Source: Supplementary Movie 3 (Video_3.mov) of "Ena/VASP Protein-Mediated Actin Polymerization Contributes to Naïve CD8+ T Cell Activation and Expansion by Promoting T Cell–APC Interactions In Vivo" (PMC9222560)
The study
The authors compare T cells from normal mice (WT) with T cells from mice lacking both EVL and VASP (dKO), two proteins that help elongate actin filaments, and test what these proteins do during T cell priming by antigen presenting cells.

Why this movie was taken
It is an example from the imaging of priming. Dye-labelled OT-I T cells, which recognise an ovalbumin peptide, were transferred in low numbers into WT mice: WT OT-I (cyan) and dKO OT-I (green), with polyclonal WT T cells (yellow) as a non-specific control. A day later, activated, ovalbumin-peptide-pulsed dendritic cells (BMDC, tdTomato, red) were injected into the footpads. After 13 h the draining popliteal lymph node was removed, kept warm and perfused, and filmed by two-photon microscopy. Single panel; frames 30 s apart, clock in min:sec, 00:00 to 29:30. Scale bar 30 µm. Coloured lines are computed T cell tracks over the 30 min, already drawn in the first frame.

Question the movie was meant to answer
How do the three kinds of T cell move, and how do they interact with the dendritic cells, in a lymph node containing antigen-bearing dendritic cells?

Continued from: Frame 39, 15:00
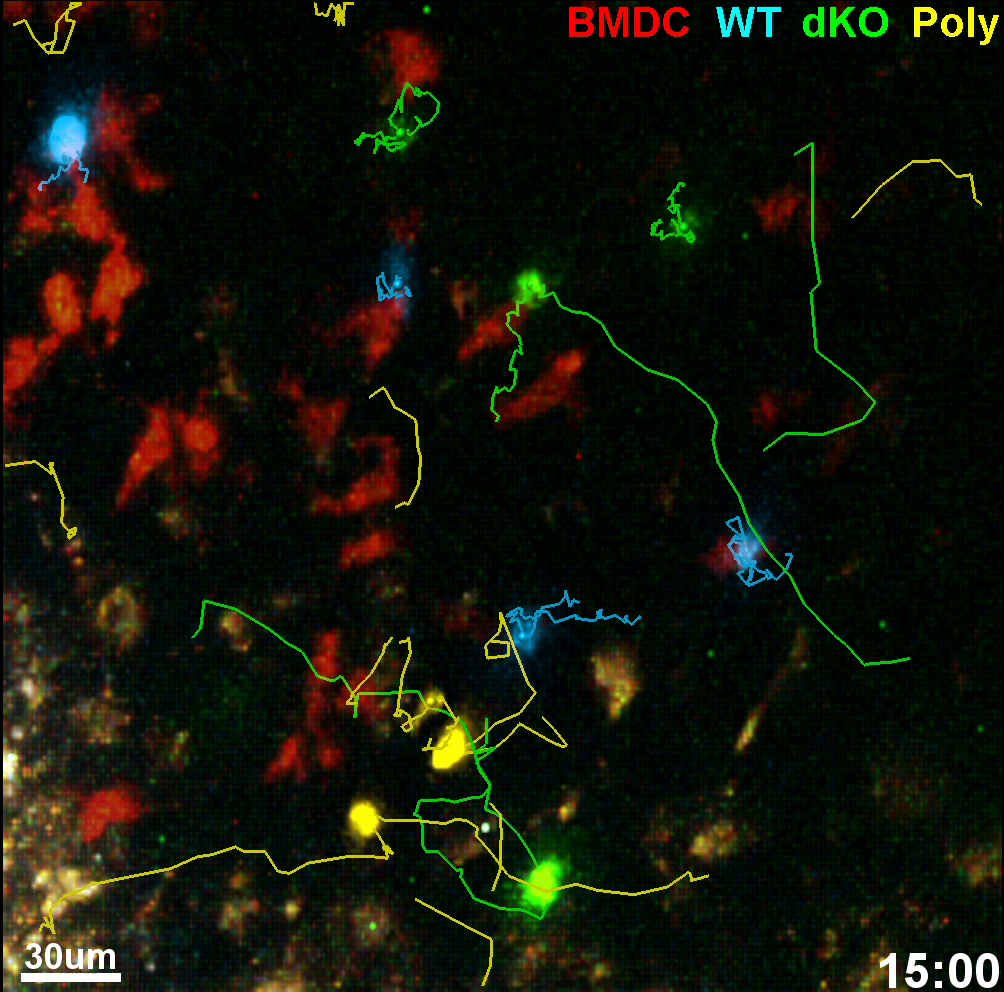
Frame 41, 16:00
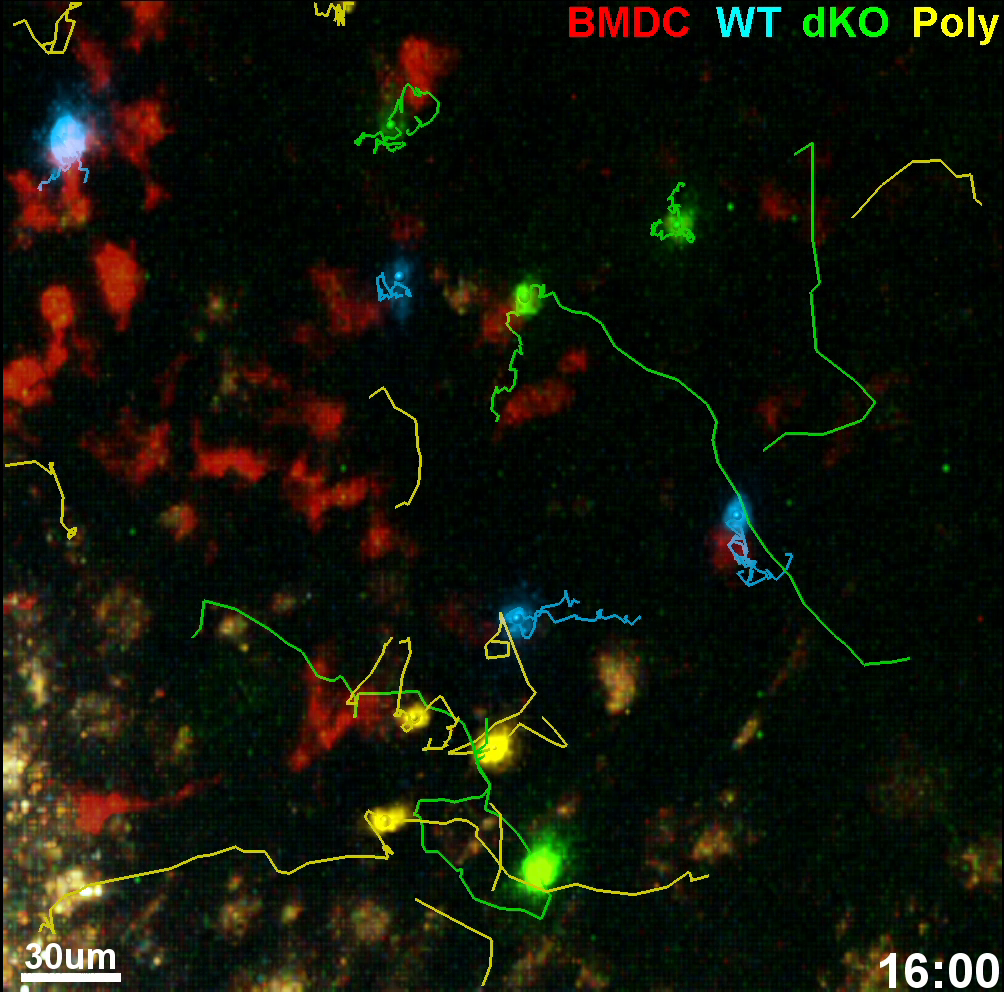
The dKO contact tightens while a WT contact slips. The captured dKO cell shifts about 4–5 µm toward its dendritic cell, which rounds up against it so that the two overlap, extending the hold without EVL and VASP. The WT cell paired with the small dendritic cell instead crawls about 11 µm in a minute to its far edge, its rear still abutting. That approaches naïve crawling speed, so this contact is probably a moving one rather than a fixed synapse, and antigen-specific WT cells need not be fully arrested.

At the second WT cell, the dendritic cell withdraws again and opens a gap, while the T cell moves only about 3 µm. The brightest WT cell stays put as its partners reshape.

Dendritic cells remain active scanners: one sends out a thin process about 25 µm long. A polyclonal cell brightens into view near a branched dendritic cell, offering another non-specific comparison, while another crawls about 13 µm. The brightest dKO cell slows to about 6 µm/min without a partner.

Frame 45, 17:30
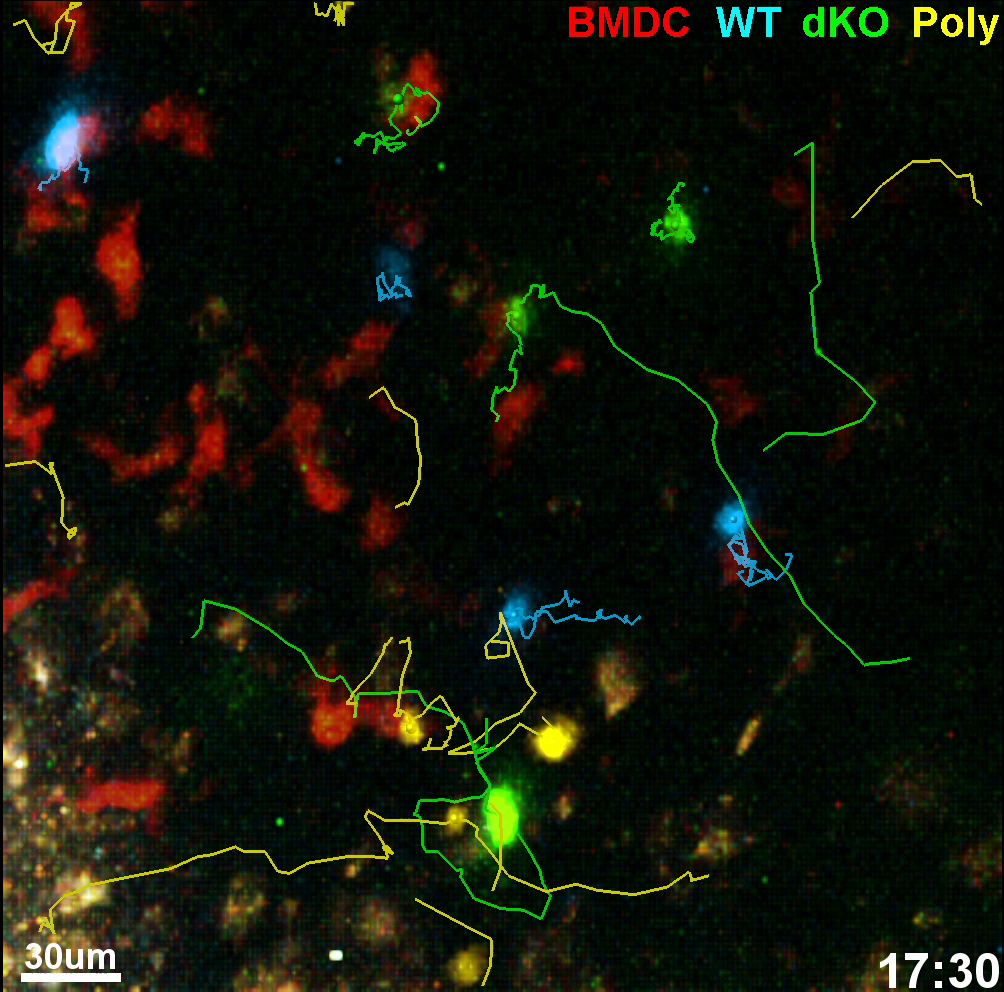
A second dKO OT-I cell now meets a dendritic cell, while the captured one keeps its partner. The local dKO cell moves about 8 µm toward a nearby dendritic cell, which also extends toward it until they overlap. Mutual approach could bring peptide–MHC within reach, but recognition is unproven. The captured dKO cell shifts about 5 µm along its partner, still apposed, so its hold remains yielding without EVL and VASP.

The WT cell with the small dendritic cell moves only about 1–2 µm, its partner still at its rear, so its earlier crawl was a brief shift within a lasting association. The second WT cell stays local although its dendritic cell has retreated further, so that slowness is not simply tethering.

A branched dendritic cell retracts processes, rounds up and abuts a polyclonal cell, which lingers there for about a minute. This probably non-specific encounter shows that short apposition alone cannot report antigen. Elsewhere, two polyclonal cells and the brightest dKO cell each crawl about 20 µm, so motility persists in all but engaged or locally confined cells.

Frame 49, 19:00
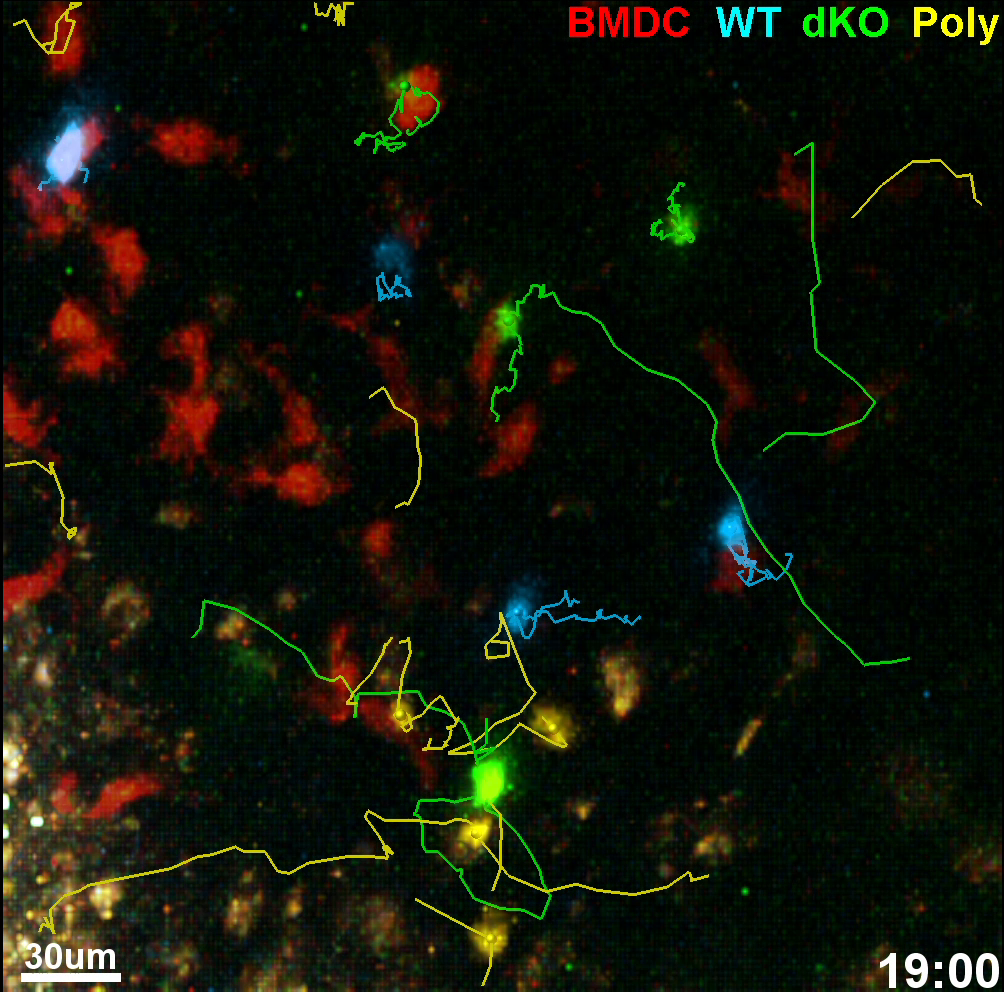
Both dKO encounters persist, so cells lacking EVL and VASP are still holding on to dendritic cells at this stage. The captured dKO cell shifts about 3 µm while its partner stretches into a slender body along its flank, again a yielding contact. The newer one moves about 4 µm around its dendritic cell, which compacts but still overlaps it. That outlasts a glancing touch, though 1.5 min is too short to call a stable synapse.

The WT pairs also hold: the brightest cell and the cell with the small dendritic cell each move only about 2–4 µm, and the latter's partner stays behind it.

The polyclonal cell beside the branched dendritic cell remains too, shifting about 5 µm as that dendritic cell spreads and sends out new processes. This probably antigen-independent stay weakens apposition further as a readout of recognition. The brightest dKO cell crawls on at about 7 µm/min, passing close to a polyclonal cell, with no dendritic cell clearly touching it.

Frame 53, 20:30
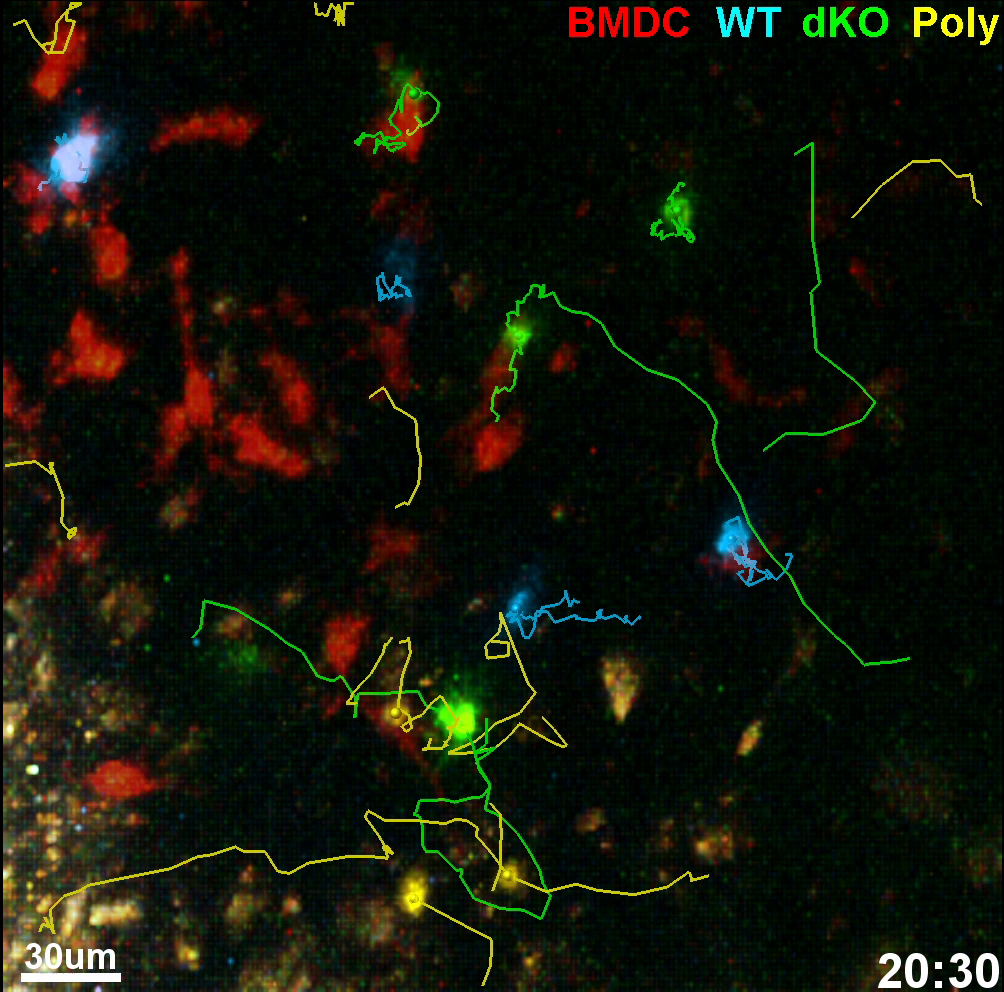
The brightest dKO OT-I cell has resumed fast search and is closing on a dendritic cell. It turns away from its recent polyclonal neighbour and crawls about 20 µm in 1.5 min, reaching roughly 17 µm/min midway, until only a narrow gap separates it from the branched dendritic cell's dim lower part. This approach offers a third dKO capture test, and its track continues into that area.

Both existing dKO encounters hold: the first captured cell slides about 5 µm along its elongated partner, and the newer one shifts about 3–4 µm while its dendritic cell stretches. The second encounter now spans about 3 min, strengthening the case for adhesion without EVL and VASP. The WT cell with the small dendritic cell drifts about 4 µm back over its partner, while the brightest WT cell barely moves.

The branched dendritic cell's upper body compacts and pulls away, yet its polyclonal neighbour moves only about 2 µm, so this cell's stillness need not depend on that body. Two other polyclonal cells crawl about 16 and 26 µm.

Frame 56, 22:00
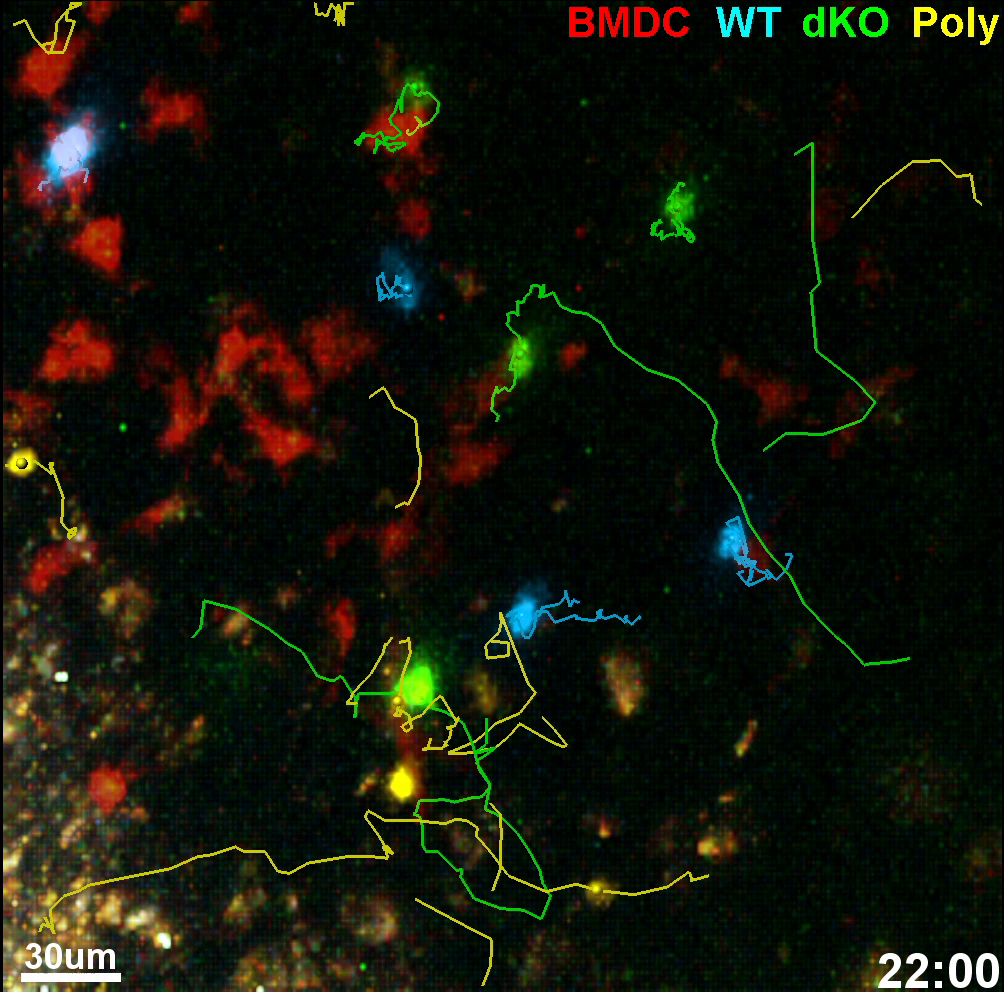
The brightest dKO OT-I cell reaches the branched dendritic cell, but it has not stopped. It crawls about 16 µm in 1.5 min at a fairly steady 9–13 µm/min, below its recent peak, and now appears to overlap the dendritic cell's dim body and press against the lingering polyclonal cell. Its track next takes a long step onward, so this is probably a scanning encounter rather than a capture. A weak or missing peptide–MHC encounter could explain that as well as poor adhesion.

The two earlier dKO associations persist. The first captured cell slides about 7 µm along its partner, which stretches into a dimmer, drawn-out body against its flank, while a second, brighter dendritic cell that had lain beside that partner moves off. The second dKO cell moves only about 2 µm, still overlapping after about 4.5 min. The WT cell with the small dendritic cell barely moves as its partner shifts around its flank.

Background motility is strong: two polyclonal cells crawl about 27 and 35 µm, the faster one slowing as it reaches the branched dendritic cell's lower end.

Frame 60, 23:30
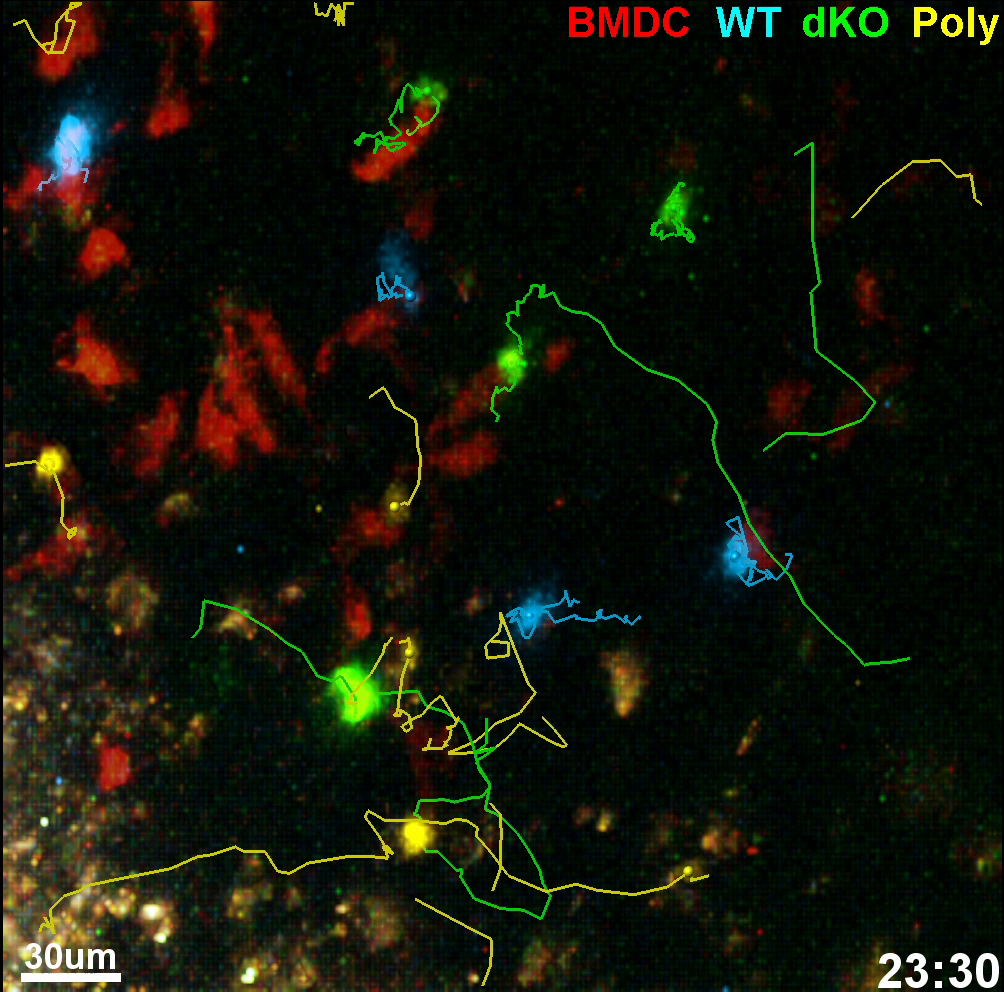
The brightest dKO cell scans the branched dendritic cell and leaves. It crawls about 20 µm in the first minute, near 19 µm/min, then almost stops a few micrometres short of another dendritic cell. Failed recognition or weak adhesion could explain the departure. The new pause is a single step, so it may be ordinary stop-and-go.

Both polyclonal neighbours of the branched dendritic cell also move off. The lingering one drifts about 14 µm, fastest at the end, and the other waits about a minute, then bursts at roughly 23 µm/min. The lingering cell had stayed beside this dendritic cell for about 6 min, presumably without recognising antigen, so a stay of a few minutes is not by itself evidence of recognition.

The earlier dKO associations last longer or are still going. The second, now also about 6 min old, moves about 3 µm but sits at one end of its dendritic cell, which has stretched away from it, possibly narrowing the contact. Only the first, at about 13 min, clearly outlasts the polyclonal stay; it shifts about 4 µm along its partner. The brightest WT cell and the one with the small dendritic cell move only about 3–5 µm, still apposed.

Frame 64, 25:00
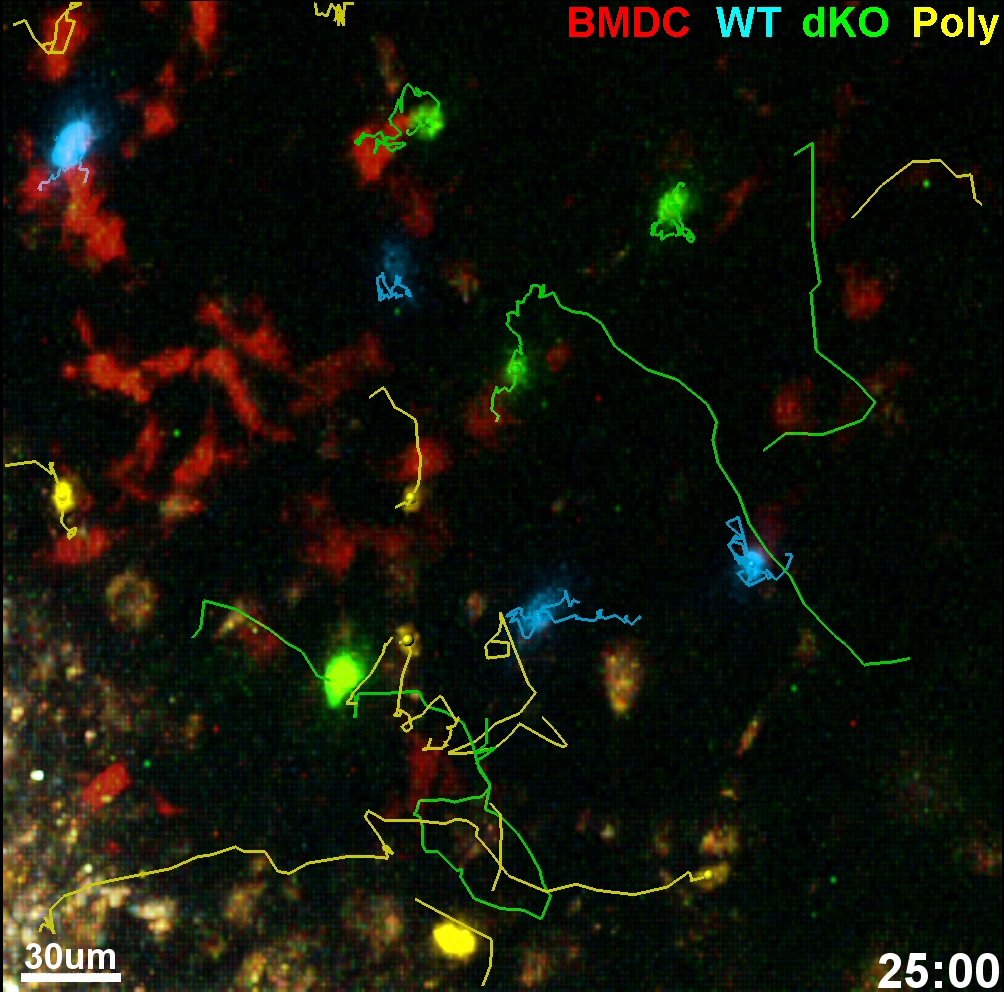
The brightest dKO cell's pause now looks like ordinary stop-and-go, because it never reaches the dendritic cell ahead. It backs off about 8 µm, returns just as fast, then advances another 6 µm while that dendritic cell draws away and the gap widens. Persistent motility without a partner fits missed contact better than failed adhesion.

The second dKO encounter, now about 7.5 min old, survives a stronger test. As its dendritic cell contracts into a compact body, the T cell follows about 9 µm at a steady pace, still abutting it. An adhesive link or active crawling could explain this. The first captured dKO cell moves only about 2 µm while its partner pulls in from a long body to a compact one, leaving a narrow gap at the end, so that contact is momentarily less certain.

A further dendritic cell extends up to the brightest WT cell's partners while that T cell barely moves. The WT cell with the small dendritic cell shifts about 5 µm, still apposed.

One polyclonal cell runs about 35 µm; another waits a minute, then steps about 10 µm toward a dendritic cell.

